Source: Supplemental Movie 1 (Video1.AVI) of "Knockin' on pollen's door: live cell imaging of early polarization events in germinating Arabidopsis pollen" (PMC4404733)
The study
The authors developed a simple slide mount for filming living Arabidopsis thaliana (Col-0) pollen on solid germination medium, and used fluorescent marker lines to follow what happens inside pollen grains and pollen tubes.

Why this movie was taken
It is a test of the multi-well version of the slide, meant for imaging pollen from up to 12 different plants at once. Ten wells are shown as ten panels (two rows of five). All pollen expresses ARO1-GFP (green), a GFP fusion of ARO1 driven by its own promoter; ARO1 was already known to be needed for polar pollen tube growth. The medium contains 10 µM epibrassinolide. Spinning-disc confocal; the methods give z-stacks of 11 slices every 3 min for this marker. The printed clock (hours:minutes) runs from 00:00 to 05:54. Scale bar 50 µm. Position B1 (probably lower row, far left; panels are not labelled) was readjusted during filming, so a sudden shift there is an artefact.

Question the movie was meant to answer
How does pollen behave over about 6 h in this mount, and does it behave alike or differently from well to well?

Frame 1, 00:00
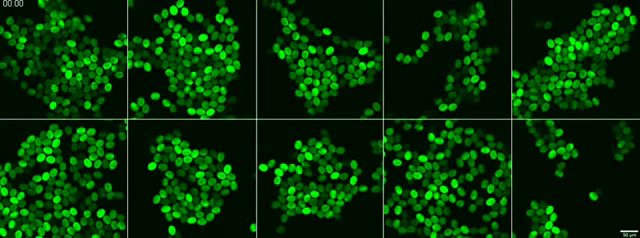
Each bright body is a pollen grain, a small male gametophyte in which a large vegetative cell encloses two sperm cells. On a compatible stigma, the desiccated grain takes up water, restarts metabolism and polarises toward one site, then pushes out a tube that carries the sperm to an ovule. In growing tubes generally, ROP GTPase signalling, calcium, actin and targeted exocytosis confine wall and membrane delivery to the tip, while turgor drives extension. ARO1 is needed for that polar growth, so ARO1-GFP can report both living vegetative cytoplasm and, potentially, where a grain builds its growth site. Here solid medium replaces the stigma, and epibrassinolide, known from other work to promote germination and tube growth, is present in the medium. The test is whether grains in separate wells germinate to the same extent and on the same schedule.

At time zero the grains are ungerminated: they are plump ovals, probably already at least partly hydrated, with no tubes. ARO1-GFP fills most of them without an obvious polar cap, although this resolution could hide one. Brightness differs among neighbours, through expression, condition or focal depth. Wells already differ in density, from crowded groups to sparse clusters, which matters because pollen germinates better when crowded in many in vitro assays.

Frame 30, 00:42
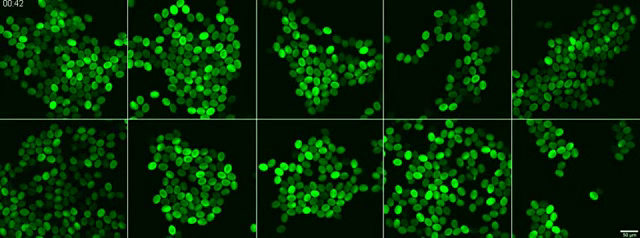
Most grains are still in the lag before germination, but the first vegetative cell has already polarised: in the lower well second from the right, one grain has put out a stub by 00:36, roughly 15 µm long by 00:42. Other grains keep their places, oval outlines and length of about 25 µm, which supports the guess that most rehydration was over before filming. On the stigma, secretory vesicles gather at the germination site about 20 min after pollination (PMC11712023), so the others are probably still preparing secretion, unseen here.

A few grains have already failed. One of the brightest, at the right edge of the lower middle cluster, loses most of its ARO1-GFP between 00:21 and 00:24 beside intact neighbours, as does a grain in the upper middle well; others collapse singly by 00:42. Loss within one 3-min step fits rupture, turgor outrunning the wall, better than protein turnover.

No convincing one-sided ARO1-GFP cap is resolved. Many grains gain a brighter rim, which a shifting focal plane could also give. The lower far-left well and the upper far-right well lose about two fifths and one third of their signal, the rest less than a tenth; with grains intact, focus drift is likelier than death.

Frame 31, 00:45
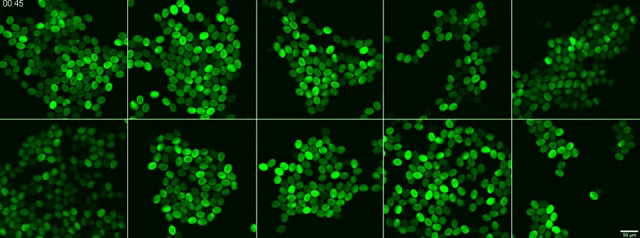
One grain in the upper far-left well has probably ruptured, while most of the population stays in the lag. At 00:42 it was among the brightest grains, at the upper left of the dense group. Three minutes later ARO1-GFP there has collapsed to a dim remnant with a small spot beside it, although adjacent grains keep their signal and places. A dimmer grain in the lower well second from the left is lost in the same step. So local a loss argues against focus drift or bleaching. The likely cause is turgor exceeding what the wall or a weakened aperture could hold, so that cytoplasm escaped; sudden death or displacement of the grain remains possible.

The short tube in the lower well second from the right persists but hardly lengthens, and no other grain has a clear tube or a new ARO1-GFP cap. In the lower far-left and upper far-right wells all grains dim together and edges blur, with no grain singled out, which strengthens the focus-drift reading there.

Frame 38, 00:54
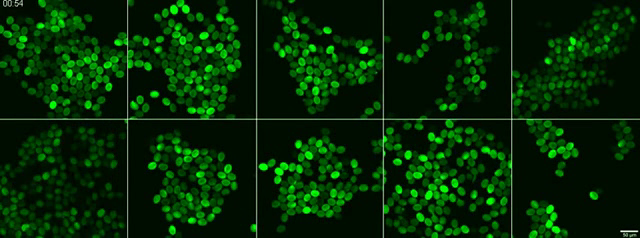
Sudden collapse of single grains is now occurring in several wells, while most of the population stays in the lag. Near the left edge of the lower well second from the right, a very bright grain loses about two thirds of its ARO1-GFP between 00:48 and 00:51, leaving a dim body with a bright speck beside it. Grains at the right edge of the lower middle cluster and in the upper middle well fail within single steps at 00:45–00:51.

Loss this fast fits rupture and escape of cytoplasm better than protein turnover. These grains have probably built turgor, but their wall yielded, perhaps at an aperture, before secretion could build a stable tube tip. Failure can also be partial: a bright grain at the lower left of the lower middle cluster dims by only about a quarter at 00:51 as a speck appears beside it, which could be a small leak or a bulge.

The stub in the lower well second from the right is still present, but blurred. Surviving grains show no convincing ARO1-GFP cap. The lower far-left and upper far-right wells keep fading as groups, and most others now dim slightly too, consistent with focus drift across the slide.

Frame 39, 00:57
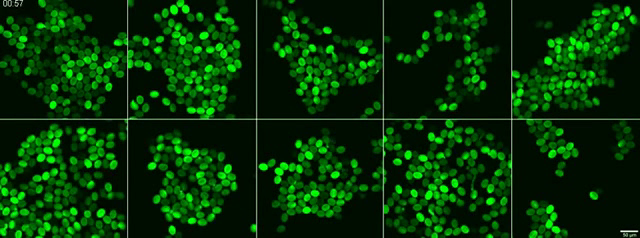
The grains in the two most faded wells, lower far-left and upper far-right, are intact and still hold ARO1-GFP. Within one 3-min step their signal rises about 2.3-fold and 1.7-fold, with each recognisable oval in its old place, and most other wells sharpen too, by up to a fifth. Vegetative cells could not plausibly make that much fusion protein so quickly, so the step reflects refocusing. It rules out mass death, and because bright rims weaken again in several wells, much of the earlier rim pattern was probably focal.

The sharper view shows that germination is under way. In the lower well second from the right, the stub seen since 00:36 is now a pollen tube about 50 µm long. Its front gains some 25 µm in this step, more than tip growth allows at the few micrometres per minute usual for Arabidopsis in vitro, so much of it had been growing out of focus. A second tube lies at that well's lower edge, and short ones stand among the grains of the upper middle well. No separate ARO1-GFP cap is visible.

Single grains still collapse in this step, in the upper well second from the left and the lower middle well. Most grains remain in the lag.

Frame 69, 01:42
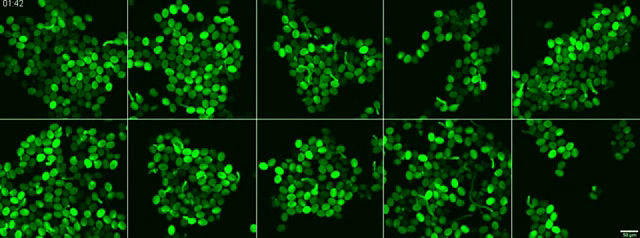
The lag has ended for a minority of vegetative cells, which have polarised and now extend tubes in all ten wells, while most grains remain ovals. In the lower well second from the right, the earliest tube lengthens from one end at about 1.9 µm/min, which fits tip growth; its older shank dims as its leading end stays brighter, probably as cytoplasm moves forward.

One grain in the lower middle well shows polarisation: ARO1-GFP becomes brightest at one spot by 01:12, the bright spot shifts to a protruding end by 01:21, and a tube grows from there. ARO1 is known to localise to the future germination site (PMC11712023), though dense cytoplasm could also brighten a bulge.

Bursting is the commoner visible event. Between 00:57 and 01:45 roughly one grain in ten abruptly loses its ARO1-GFP within a single step, in crowded and sparse wells alike. Several leave a dim body with a new bright clump beside it that then stays put, as the isolated grain of the lower far-right well does between 01:27 and 01:30. That looks like cytoplasm pushed out through a failed wall.

Germination is asynchronous: the lower well second from the right and the upper middle one lead, and the upper far-left shows few.

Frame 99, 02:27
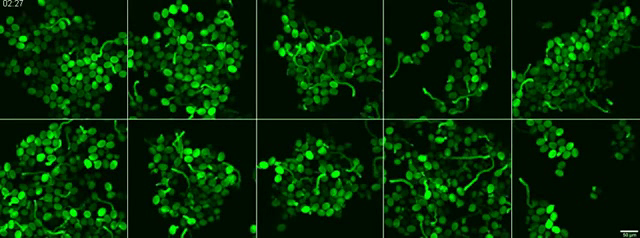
Tip growth now dominates in the grains that have germinated: the vegetative cells lengthen almost entirely by advancing their leading ends, while most grains remain ovals. In the lower well second from the right, a straight tube advances about 85 µm in 45 minutes, a steady 1.9 µm/min. Such steadiness suggests that wall delivery by secretion is keeping pace with turgor-driven stretching.

New tubes keep appearing. In the same well, a small bright ARO1-GFP spot near 01:57 precedes a tube that then grows at a similar rate. Some leading ends outshine their shanks, and several parent grains dim as their tubes lengthen, supporting forward movement of cytoplasm. A membrane cap of ARO1 cannot be distinguished here. Tubes head in many directions and some bend, with no shared target.

All wells now have tubes, but the upper far-left well still has few. The early, long tube noted before has faded from view, through loss of focus or cytoplasm; no burst is visible.

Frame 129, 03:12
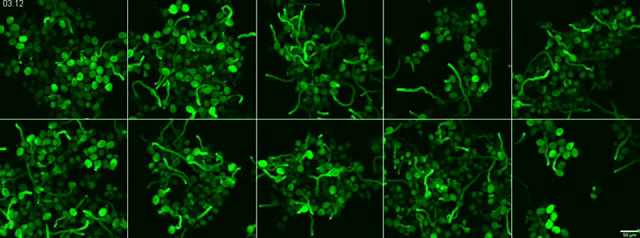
Germination has spread and the established tubes are well into sustained tip growth, so several wells now have long, criss-crossing tubes. In the lower well second from the left, one tube advances about 85 µm between 02:42 and 03:12, nearly 3 µm/min, faster than the 1.9 µm/min tube earlier. A hooking tube in the well above manages only about 1.5 µm/min and curls back to the grains beside it. Tubes in the same medium therefore set different paces, and several curl or loop, so the growth site is maintained but its direction drifts without pistil guidance, as in other Arabidopsis pollen on synthetic medium, where trajectories are random (PMC2726614).

Tubes increasingly carry their cytoplasm as a forward-moving segment. In the upper well second from the right, one tube's leading end advances about 80 µm while its older shank fades. Vacuole expansion behind the cytoplasm, with callose plugs as known from other work, probably explains this, although focus contributes and plugs are not visible. ARO1-GFP fills the front without a resolvable cap.

The upper far-left well still lags, so timing and yield differ between wells despite the same medium.

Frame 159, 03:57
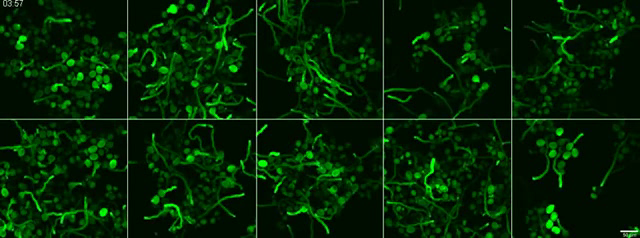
The vegetative cells keep converting stored contents into tube length, and late germination still adds new tips. In the upper well second from the left, one tube makes a U-turn and heads back toward its own grains, covering roughly 85 µm between 03:18 and 03:57, about 2.2 µm/min. It turns without visibly stalling, so the growth site can probably be re-aimed while secretion continues. In the upper middle well, several tubes run side by side toward the lower right, but contact or crowding could align them as readily as a shared cue.

Also there, a tube leaves the field at its left edge around 03:27, and the shank left behind then fades steadily. This supports cytoplasm moving forward with the tip, though focus could add to the fading. In the sparse lower far-right well paces range from about 0.9 µm/min, for a newly emerged stub, to 1.8 µm/min, so its best tube matches those of crowded wells. Most upper far-left grains remain ovals. Germination yield therefore still differs between wells, while tube speed varies at least as much within one.

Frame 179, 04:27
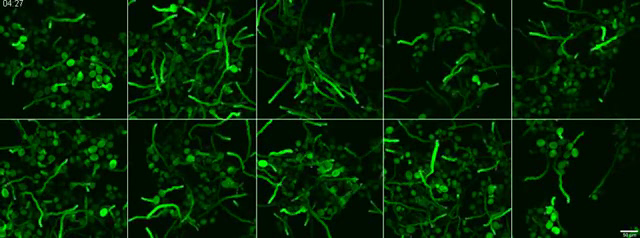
Tip growth remains active in most tubes more than four hours in, but some tips have now stopped. In the lower well second from the left, two tips lie almost end to end at the top of an arch. By 04:12 they separate, one continuing toward the well's upper edge and the other turning down and away at about 2 µm/min. Neither bursts or arrests, so each growth site probably re-aims around a neighbour, although they may lie at different depths.

In the sparse lower far-right well, by contrast, two tubes of the upper cluster arrest: a short one stops advancing at about 04:03 and a longer one at about 04:12, while a third from the same cluster keeps growing. Their ends stay visible and in place, so this is a real stop without a burst; reserves or secretion may have failed, but the cause is not seen.

In the upper middle well, tubes now fan to both lower sides, one advancing toward the lower left at nearly 3 µm/min. This weakens the idea of a shared directional cue. Germination is not finished: in the lower far-right well, one grain in the lower cluster starts a tube after 04:00 and another, in the upper cluster, bulges from about 04:12. Most upper far-left grains are still ovals.

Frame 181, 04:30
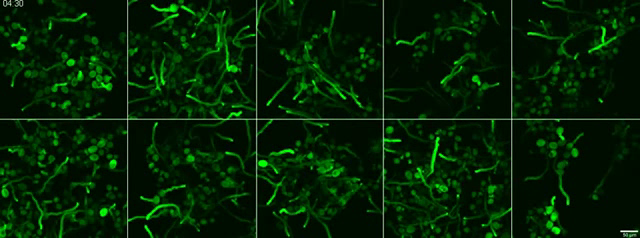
Tip growth simply continues over this 3-minute step: vegetative cells add a few micrometres at their leading ends, and no burst, arrest or convincing new germination is visible. In the upper middle well, the tube heading toward the lower left advances about 8 µm, keeping its earlier pace of nearly 3 µm/min. Tubes in the lower middle well gain roughly 5 µm, and a wavy one begins to bend downward at its front. Steady small gains in opposing directions are what growing tips would produce, whereas drift would move everything together. Secretion probably still matches turgor-driven wall stretching, with each tip running at its own rate.

The contrasting pale ends seen on many tubes at 04:27 vanish together in every well, so they reflect video encoding, not an ARO1-GFP cap being lost. The accompanying slight dimming of shanks and grains should not be read as cytoplasm leaving them. Most upper far-left grains remain ungerminated.

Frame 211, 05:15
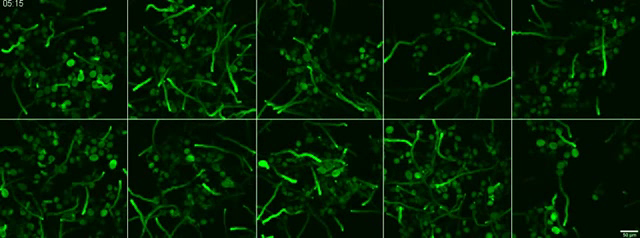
The system is still in sustained tip growth after five hours, with germination continuing and occasional late failures. In the lower middle well, the wavy tube's front advances about 80 µm in 45 minutes, near 1.8 µm/min. Its ARO1-GFP-rich segment moves forward and the shank behind dims, again fitting cytoplasm carried behind the tip. A small spot below it becomes a straight tube lengthening at a similar pace, though some of it may have come into focus.

The brightest grain at that well's left edge, oval until now, bulges on one side by 05:12. It is probably starting a tube, so a long lag does not mean a grain is dead. More short tubes also appear in the lagging upper far-left well, so part of its deficit was delay.

In the lower far-left well, one very bright grain at the lower edge collapses between 05:06 and 05:09 while a dim body stays in its place and neighbours persist. Rupture is therefore likelier than displacement, and turgor can probably still outrun the wall this late. Growth can also simply stop: the tube that began after 04:00 in the sparse lower far-right well's lower cluster has not advanced since about 05:00.

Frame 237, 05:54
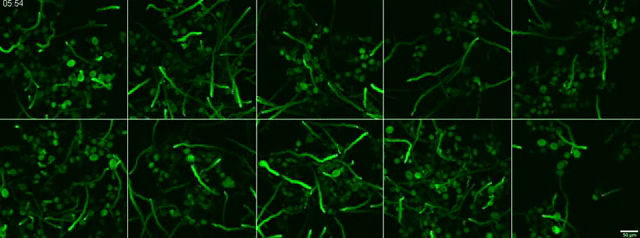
The pollen ends the six hours still making and extending tubes, although not every tip is keeping pace. In the lower middle well, the grain that bulged at 05:15 has now made a short tube, growing at roughly 1 µm/min; this confirms that a grain can stay ungerminated for five hours and still polarise. A straight tube on that well's right side advances about 70 µm, near 1.8 µm/min. The wavy tube turns upward beside a clump of grains and covers only about 50 µm, slower than before. Its growth site has probably been re-aimed, but contact was not proven.

In the sparse lower far-right well, another short tube emerges from the lower cluster by 05:36 and lengthens at nearly 2 µm/min, beside the neighbour whose tube stopped earlier. By contrast, a vertical tube in the upper far-right well, which had been growing at about 1.9 µm/min, makes no measurable advance after about 05:27. Its tip stays in view at one point while its ARO1-GFP fades by about a fifth, so this is an arrest without bursting.

The mount therefore sustains germination and tip growth in every well, but timing, yield and speed vary between and within wells. ARO1-GFP marks the cytoplasm-rich fronts without revealing a definite tip cap at this resolution.

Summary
Each pollen grain is a vegetative cell that must choose one growth site, then extend a tube there by secreting new wall while turgor stretches it. Through 00:54 nearly all grains stayed oval, in a lag probably spent preparing secretion. The first stub was visible by 00:36, several tubes by 00:57, and at least one in every well by 01:42. Single grains abruptly lost ARO1-GFP from 00:21 onward, and roughly one grain in ten did so between 00:57 and 01:45, as germination began; clumps left beside several fit bursting. Measured tips mostly advanced at about 1–3 µm/min, bending and sometimes reversing without an ovule or pistil to guide them. ARO1-GFP stayed bright toward the fronts while shanks and some parent grains dimmed, which fits cytoplasm moving forward, with focus loss and bleaching possibly contributing. By 04:27 long tubes crossed most wells. New tubes still emerged until 05:54, although some older tubes had arrested, the first at about 04:03.

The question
The movie answers partly. Wells behave alike in kind: lag, bursting of some grains, tubes in all ten by 01:42, and sustained tip growth at 04:27 and 05:54. The mount therefore kept pollen active for about 6 h. They differ in timing, apparent yield and pace: at 02:27 the upper middle well and the lower well second from right were ahead, while the upper far-left well lagged and partly caught up later. Grains and tubes within one well differed at least as much. Density, focus and tubes leaving the field confound ranking, and dim ovals at the end could be ungerminated or emptied grains. Without full counts, replicate wells per plant or medium without epibrassinolide, neither plant differences nor a hormone effect can be judged.

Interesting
1. Many grains appear to burst before making a tube, from 00:21 onward and especially as germination starts. Turgor may rise before the wall at the exit site is strong enough. I am fairly sure of rupture, because several grains dim within one 3-min step and leave a fixed ARO1-GFP clump beside them. Brightfield filming with a membrane-integrity dye, across medium osmolarities, would test it.

2. A grain in the lower middle well stayed oval for five hours, bulged by 05:12 and then formed a tube, while some earlier tubes in other wells had already stopped. Late polarisation is fairly certain, its cause unknown. Maturity or local crowding may set the lag. Tracking hundreds of grains from staged flowers at controlled densities would separate these.

3. In one lower middle grain, ARO1-GFP became brightest at one spot by 01:12 and at the emerging tube end by 01:21. ARO1 is known to localise to the future germination site (PMC11712023), but here dense cytoplasm could look the same, as could the bright tube ends at 04:27, whose pale contrast vanished at 04:30 through encoding. My confidence in enrichment is moderate for the grain and low for the tube ends. Uncompressed, higher-magnification imaging of ARO1-GFP alongside a free cytosolic fluorophore would distinguish them.

